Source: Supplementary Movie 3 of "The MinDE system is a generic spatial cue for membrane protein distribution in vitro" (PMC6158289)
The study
The authors work without cells. They put purified E. coli MinD and MinE with ATP on flat supported lipid bilayers (DOPC/DOPG), where these proteins are known to self-organize, and ask whether this affects other molecules that have no known specific interaction with them.

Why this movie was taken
It compares mCherry constructs carrying different numbers of the E. coli MinD membrane-targeting sequence (MTS). Four columns, left to right: His-mCh (control without MTS), mCh-MTS(1xMinD), mCh-MTS(2xMinD), and the dimerizing mCh-Jun-MTS(1xMinD) (label in the movie; the supplementary description writes 2xMinD). Cartoons above show the constructs. Top row, green: EGFP-MinD (30% of the MinD). Bottom row, magenta: the mCherry construct in the same field. MinD, MinE and each construct are at 1 µM. Confocal, 75 frames about 4 s apart, clock 0 to 294 s; by the general protocol, imaging began about 1 h after ATP. Scale bars 50 µm. Magenta brightness cannot be compared between columns.

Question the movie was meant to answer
How is each mCherry construct distributed over space and time when MinD and MinE are active on the membrane, and does this depend on the MTS it carries?

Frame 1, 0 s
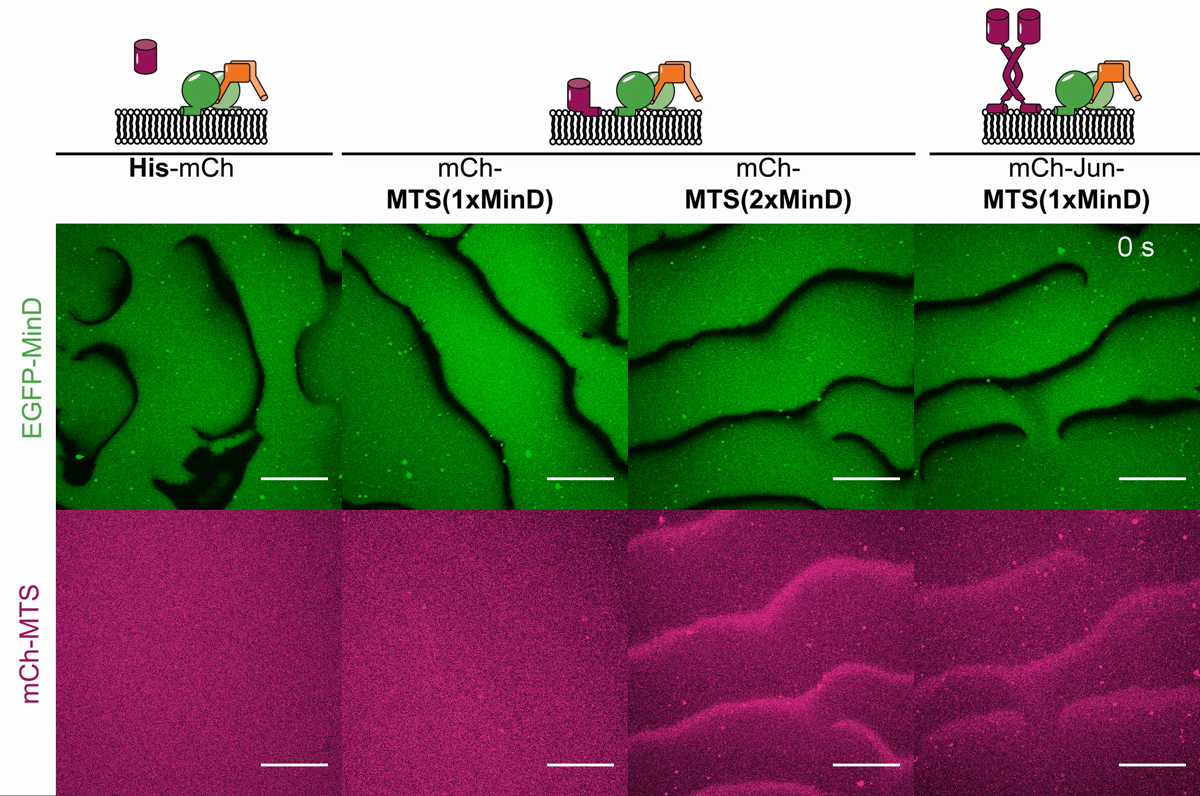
The Min proteins have already organized into a travelling-wave type of pattern: EGFP-MinD covers broad bands of bilayer, separated by narrow MinD-poor troughs, some with free, curled ends. From other work, ATP-bound MinD dimerizes and inserts its amphipathic C-terminal helix, the MTS, into the bilayer, recruiting more MinD and MinE; MinE then stimulates ATP hydrolysis and MinD detaches, exchanges its nucleotide and rebinds elsewhere. The troughs probably mark membrane that MinE has just cleared, though MinE is unlabelled and one frame cannot show direction.

The mCherry constructs have no known specific binding to MinDE, so they test whether this cycle can position bystanders, and how strongly they must hold the membrane. His-mCh, without an anchor, shows no pattern although MinD is patterned above it. mCh-MTS(1xMinD) is close to that: its signal is only about 3% higher in the troughs, nearly lost in the noise. One copy of this helix is known to bind membrane weakly [PMC6803595]. The two-helix construct and the Jun dimer, which pairs two helices, are clearly enriched along the MinD-poor troughs and sparser under the MinD bands. This anticorrelation fits exclusion from MinD-crowded membrane, but a single frame cannot separate blocked binding from lateral displacement. The angular MinD-free patch in the His-mCh field joins a trough and holds a faint MinD haze, so it is probably a wider clearing of the same kind.

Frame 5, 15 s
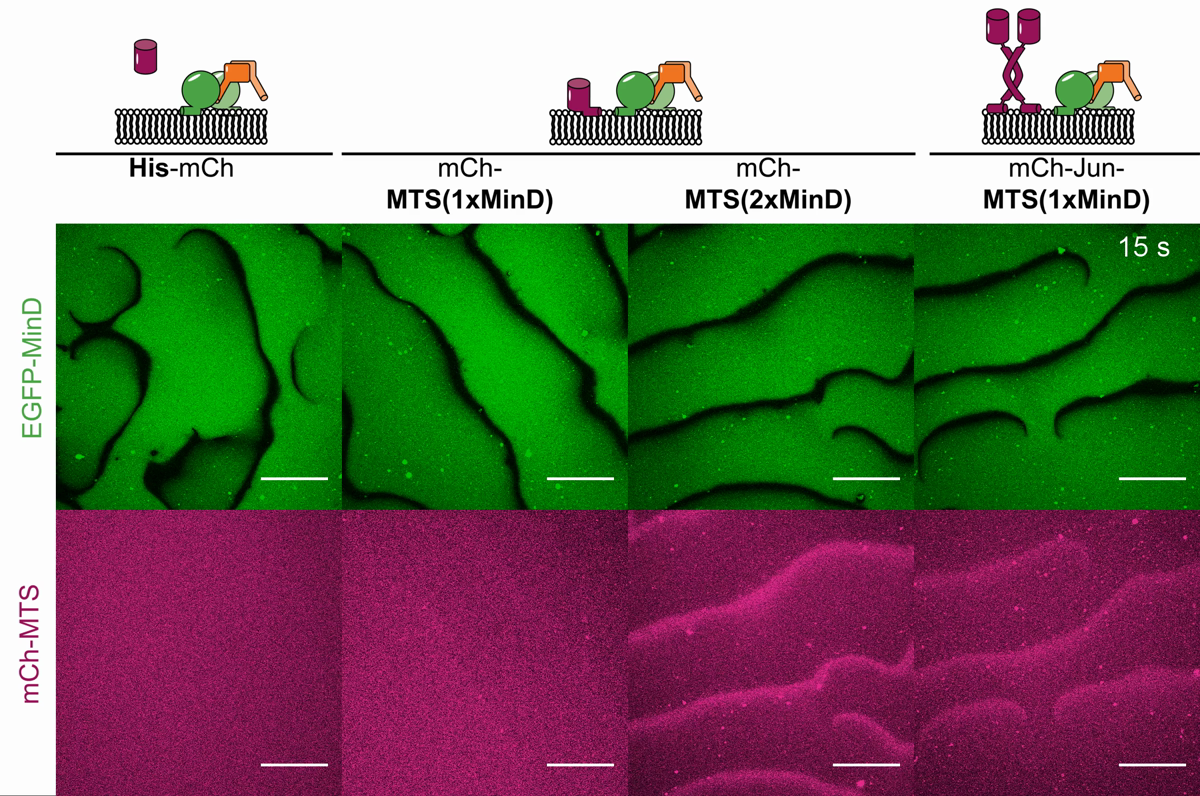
The Min cycle is now visibly turning over: MinD detaches along one side of each trough and rebinds along the other, so the troughs travel, by roughly 10 µm in places over these 15 s. In the 1xMTS field the trough advances into the denser MinD band and leaves sparser MinD behind it. This fits MinD accumulating until MinE clears it, although MinE itself is unseen.

In the two-helix and Jun-dimer fields, the mCherry enrichment moves along with the MinD-poor membrane and vacates places that MinD reoccupies. The bystanders are therefore being repositioned continuously rather than held at fixed sites. Local unbinding and rebinding or lateral movement could both do this. The single-helix construct's faint excess, about 3%, also moves with its troughs, whereas His-mCh stays flat as MinD waves pass.

The angular clearing in the His-mCh field behaves like the troughs: MinD begins to refill its interior by about 7 s and covers most of it sparsely by 15 s, leaving a trough around it. Nearby, two troughs have joined.

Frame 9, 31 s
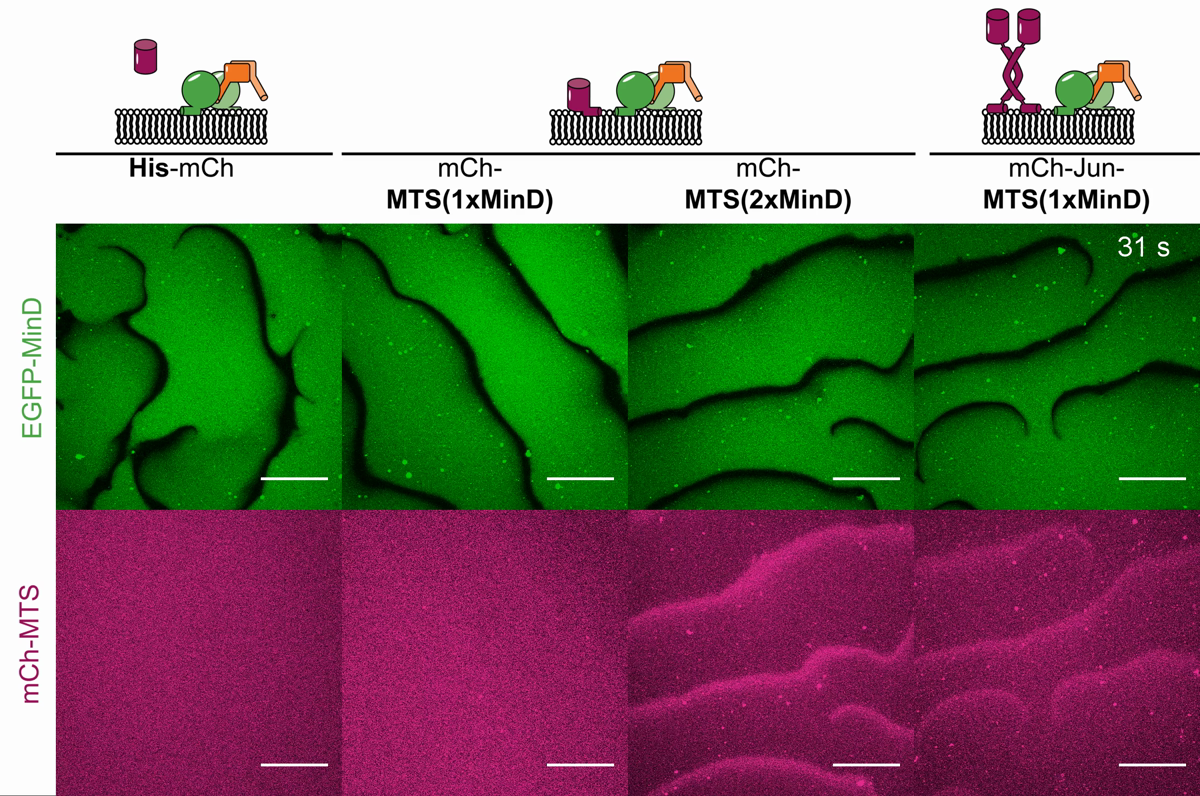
MinD detachment does not always advance as a smooth front. In the two-helix field, small MinD-free spots open in the band just ahead of the upper trough by about 23 s, and the advancing trough has absorbed them by 31 s. These are probably spots where MinE-stimulated release locally got ahead. The mCherry edge turns ragged there too, so the two-helix bystander occupies newly cleared membrane within seconds.

The profile of the mCherry band adds to this. It rises sharply at the advancing edge, where MinD drops abruptly, and fades more gradually behind, where MinD is rebuilding. This fits progressive exclusion as MinD density rises, but does not separate blocked binding from lateral displacement. The Jun dimer keeps tracking its troughs. Their free ends stay nearly fixed while the arms advance, as expected for spiral tips.

In the His-mCh field, the main trough joins a neighbouring arc, and in the 1xMTS field MinD rebinding narrows one trough to a thin line. His-mCh shows no response; the single-helix construct keeps only its faint excess in the troughs, about 2%.

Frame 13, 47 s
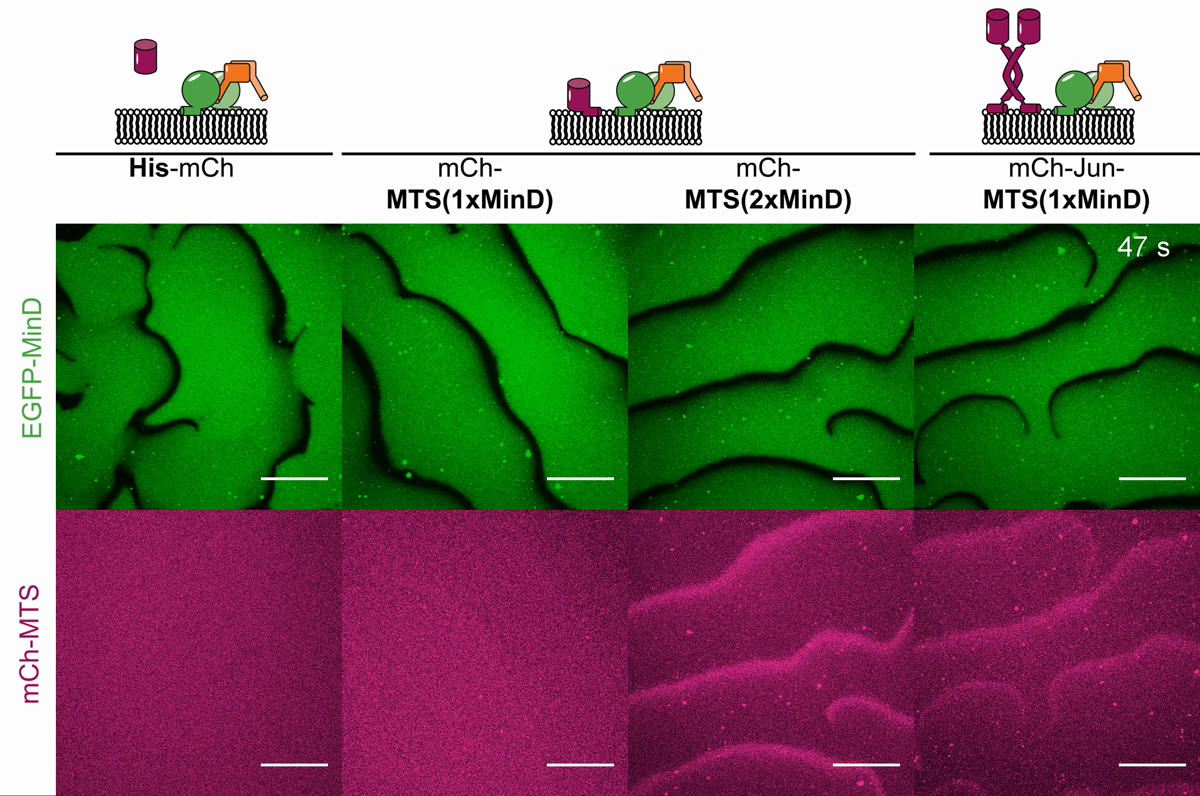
MinD release fronts keep advancing around nearly stationary free ends, which supports the spiral-tip reading. In the two-helix field the arm rises and its end curls into a tighter hook, and the mCherry enrichment bends with it. In the Jun field a main trough moves toward a hooked tip that barely shifts, roughly halving the MinD-covered gap between them. By 43–47 s that trough bulges where it faces the tip, probably because MinE-stimulated release runs locally ahead. The dimer follows here too, although its band is fainter and noisier around the thin hook.

Troughs can also be cut. In the His-mCh field MinD rebinds across the trough on one side, leaving two separate segments by 47 s, and it also closes a link below the central hook. His-mCh shows no response to this rearrangement. The single-helix construct keeps a faint band, under 3%, along its moving troughs, so even one helix is redistributed slightly.

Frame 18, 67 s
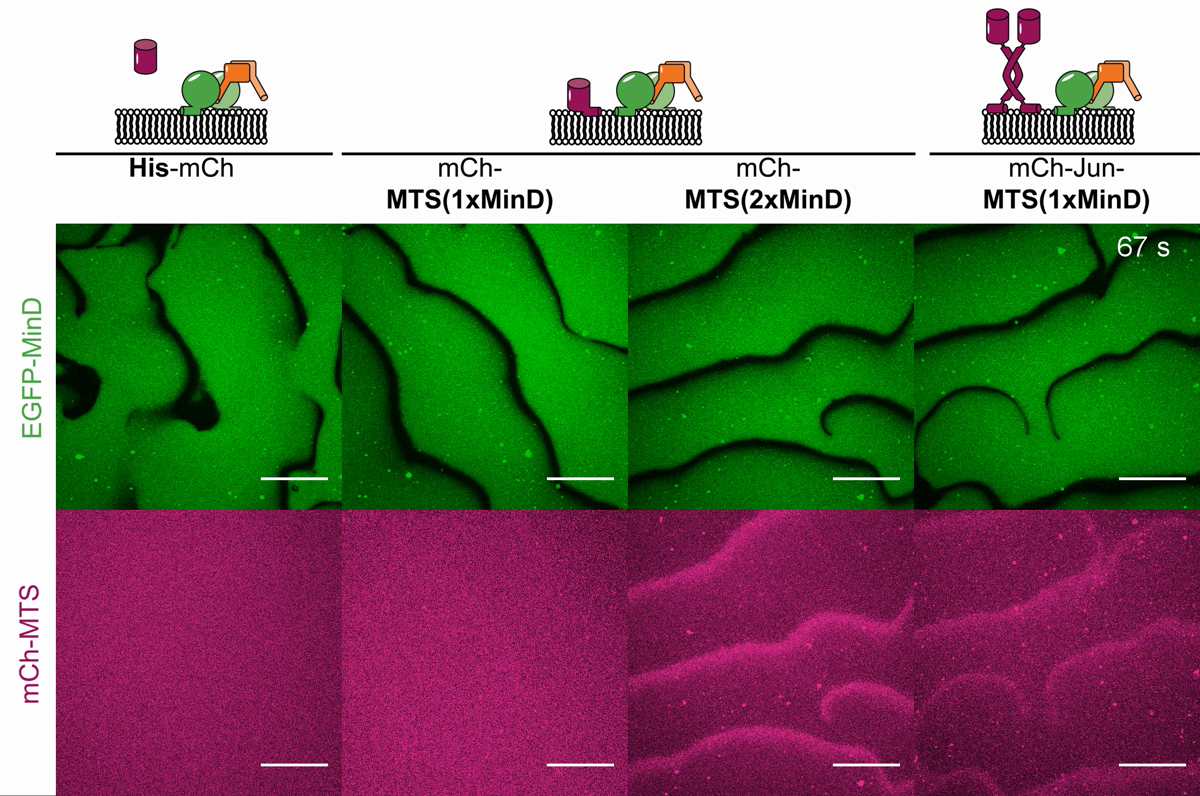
MinE-stimulated release has now removed the last MinD between the Jun field's main trough and the hooked tip. The gap closes by about 59-63 s, and by 67 s the two troughs share a broader MinD-free junction. The Jun dimer's enrichment becomes Y-shaped there, so it occupies the newly cleared membrane within seconds. The two free ends facing each other lower in this field barely move while their arms advance, again like spiral tips.

The His-mCh field shows that a free end need not stay a thin tip. Its central tail thickens from about 51 s into a MinD-free patch some 20 µm across, and another opening enlarges at the field edge. Release is probably outrunning rebinding locally, perhaps because of a high MinE:MinD ratio, which is not measured here. Even these large clearings leave His-mCh without visible pattern, which makes a narrow trough hiding its response less likely.

The two-helix enrichment rises with its curling arm, while the single-helix construct keeps only a faint excess, about 2%, along its advancing troughs.

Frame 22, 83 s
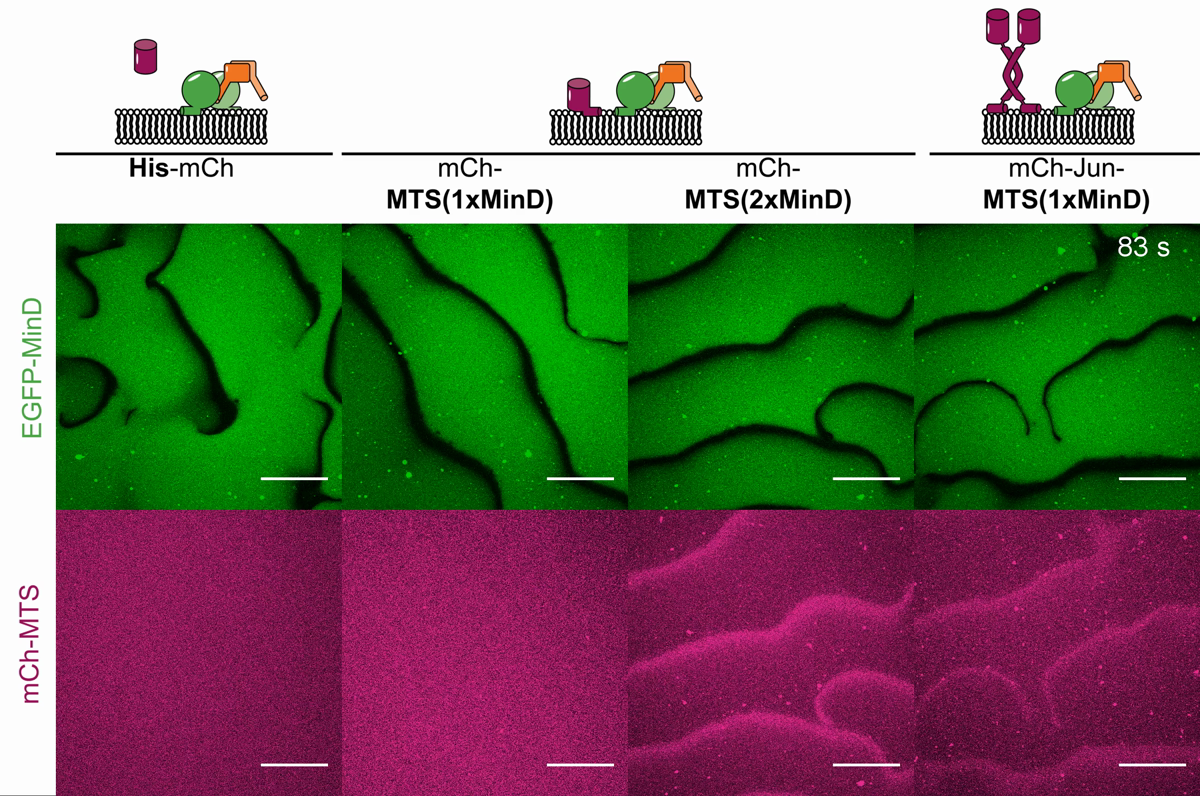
Release fronts can run into spiral tips and fuse with them. In the two-helix field the lower trough advances toward the hook, whose tip barely moves, and by 83 s MinE-stimulated release has removed the MinD between them. The two-helix enrichment now runs from the hook into the lower band, so this bystander fills the new junction within about one frame, as the dimer did at its own junction. Along the bottom of the Jun field, separate troughs have also joined into one, with a faint dimer band following.

The His-mCh field shows how a clearing becomes a wave. MinD rebinds inside the opening at the field edge while release continues around its rim, leaving an expanding arc-shaped trough. The membrane cleared longest probably recovers its capacity to recruit MinD first. MinD also begins refilling the central clearing, so it was transient. His-mCh stays featureless through clearing and refilling, and the single-helix construct shows only its faint excess in the troughs.

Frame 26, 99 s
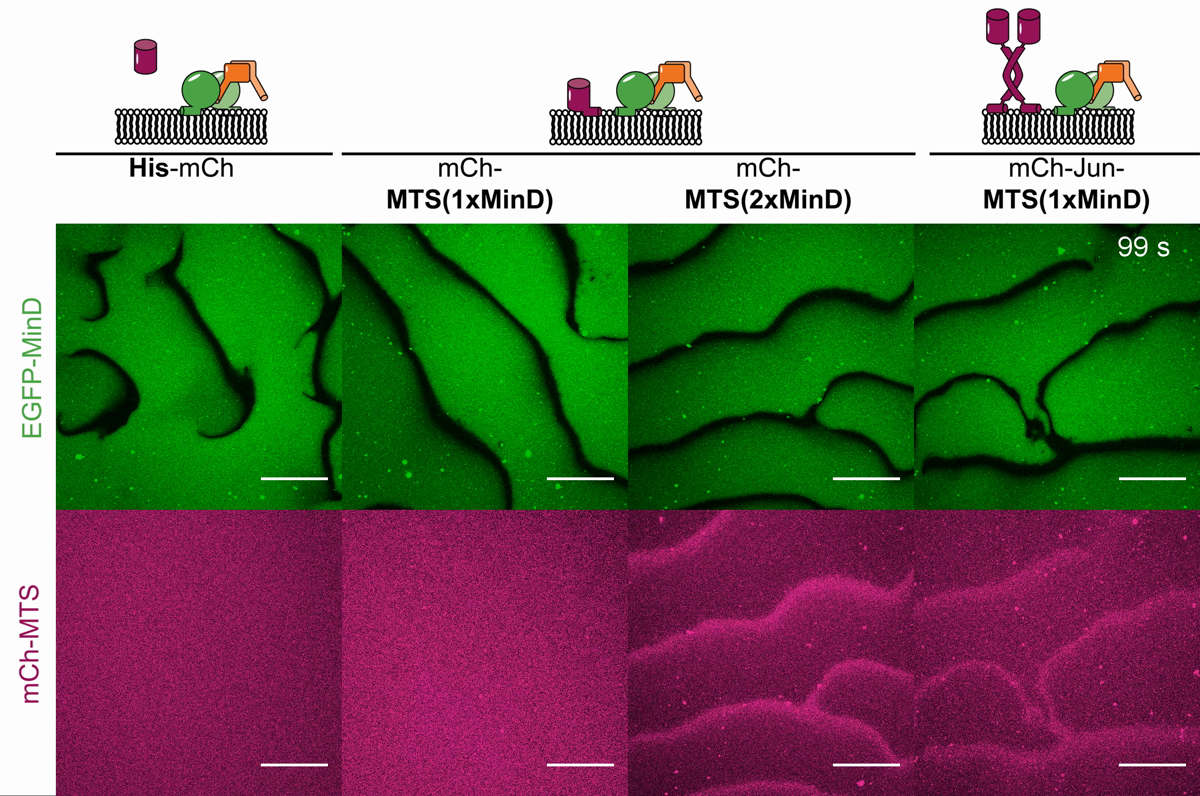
MinE-stimulated release is now joining separate wave fronts in the Jun field. Its two facing free ends had barely moved, but from about 91 s MinD is lost around them as the lower trough advances. By 95 s that trough bulges up to meet one end, and by 99 s both ends share a junction with it, enclosing a small remnant of MinD. Spiral tips therefore stay put only until another front reaches them. The dimer's enrichment extends through this new link by 99 s, again following newly cleared membrane within seconds.

In the His-mCh field, MinD refills most of the central clearing, leaving a thin, curled trough. The arc at the field edge absorbs a MinD-free spot ahead of it and becomes ragged. Similar spots open ahead of a 1xMTS trough by 99 s, so patchy release is not peculiar to membrane with strongly bound bystanders. His-mCh stays flat and the single-helix construct only a few percent above it in the troughs, while the two-helix bands keep moving clearly with theirs.

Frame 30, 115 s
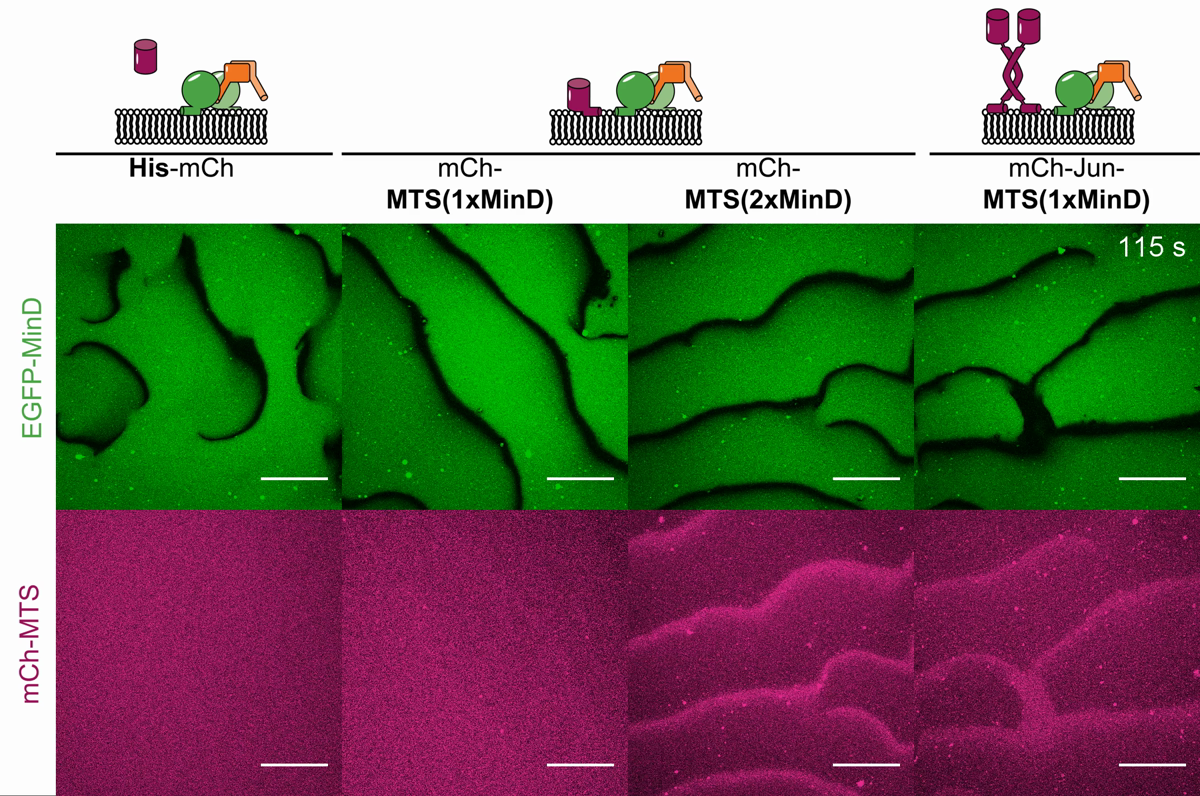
MinD rebinding is now reconnecting wave fronts as well as MinE-stimulated release. In the two-helix field, the junction formed at 83 s does not last: MinD rebinds across the root of the lower arm by about 107-111 s, leaving that arm with a new free end while the other part of the trough stays joined to the former hook. The fronts have exchanged partners, and the two-helix enrichment splits likewise, fading where MinD returned.

In the Jun field, the enclosed MinD remnant is gone by 107 s, leaving a MinD-free junction far wider than the original links. The dimer spreads across it as a similarly broad band, so its enrichment follows the cleared area, not just the front edge.

In the His-mCh field, MinD rebinding cuts the edge trough into pieces, while the 1xMTS trough absorbs some of the spots ahead of it. His-mCh outlines none of this. The broad diffuse shading in the single-helix field does not follow the troughs and is probably optical, but above it lies a faint excess of about 3% that does.

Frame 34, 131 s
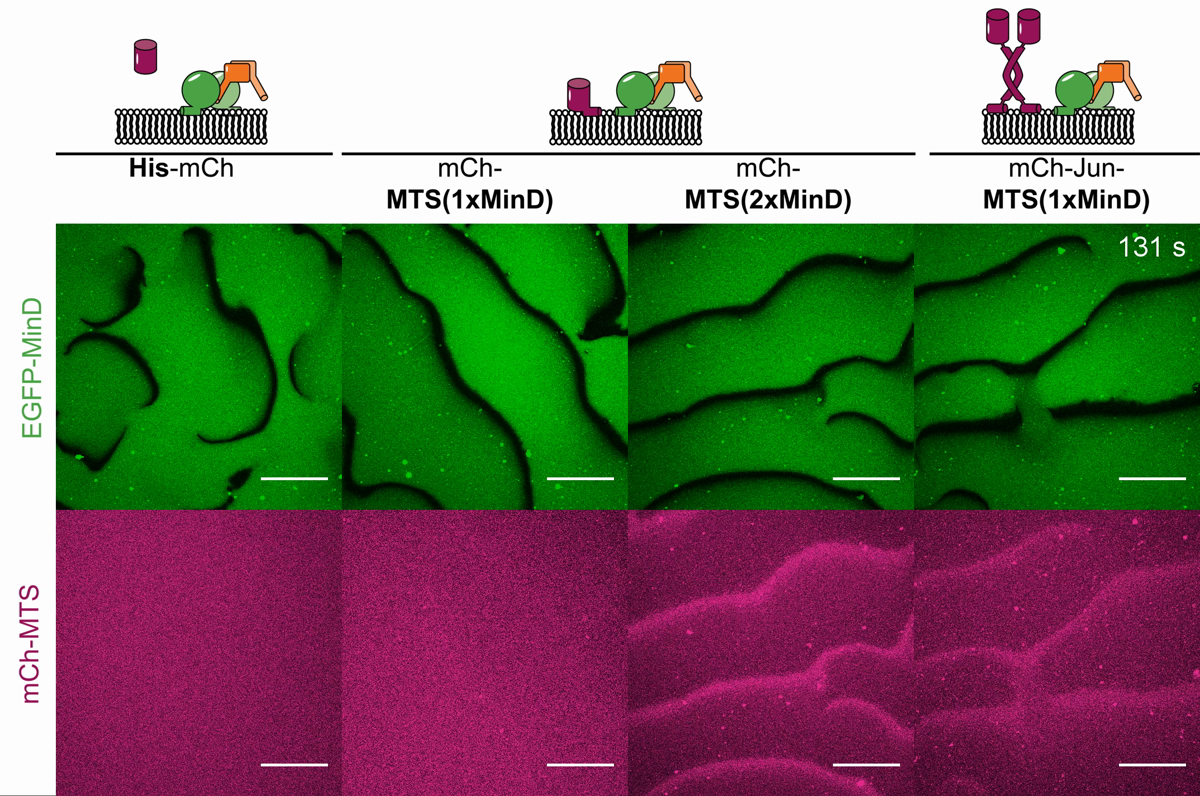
MinD rebinding is now undoing the widest clearing in the Jun field. MinD begins to return by 119 s, forms a sparse haze across the former junction by 123 s, and is denser but still below the surrounding bands at 131 s. This splits the network into an upper front joining the left arc to the right arm, and a lower trough interrupted at the old junction. The dimer's broad band fades over the same seconds without vanishing, and a faint residue remains where MinD is still sparse. That graded loss supports exclusion scaling with MinD density, but still cannot tell unbinding from lateral displacement.

In the two-helix field, the rising arm turns sharply upward at the field edge by 127–131 s, and the enrichment follows.

The 1xMTS trough has absorbed the remaining spots ahead of it into a solid clearing, where the single-helix construct is again only some 3% brighter than under MinD. In the His-mCh field, MinD thins the right edge trough while a new MinD-free patch opens at the lower edge from about 123 s. His-mCh shows no matching pattern.

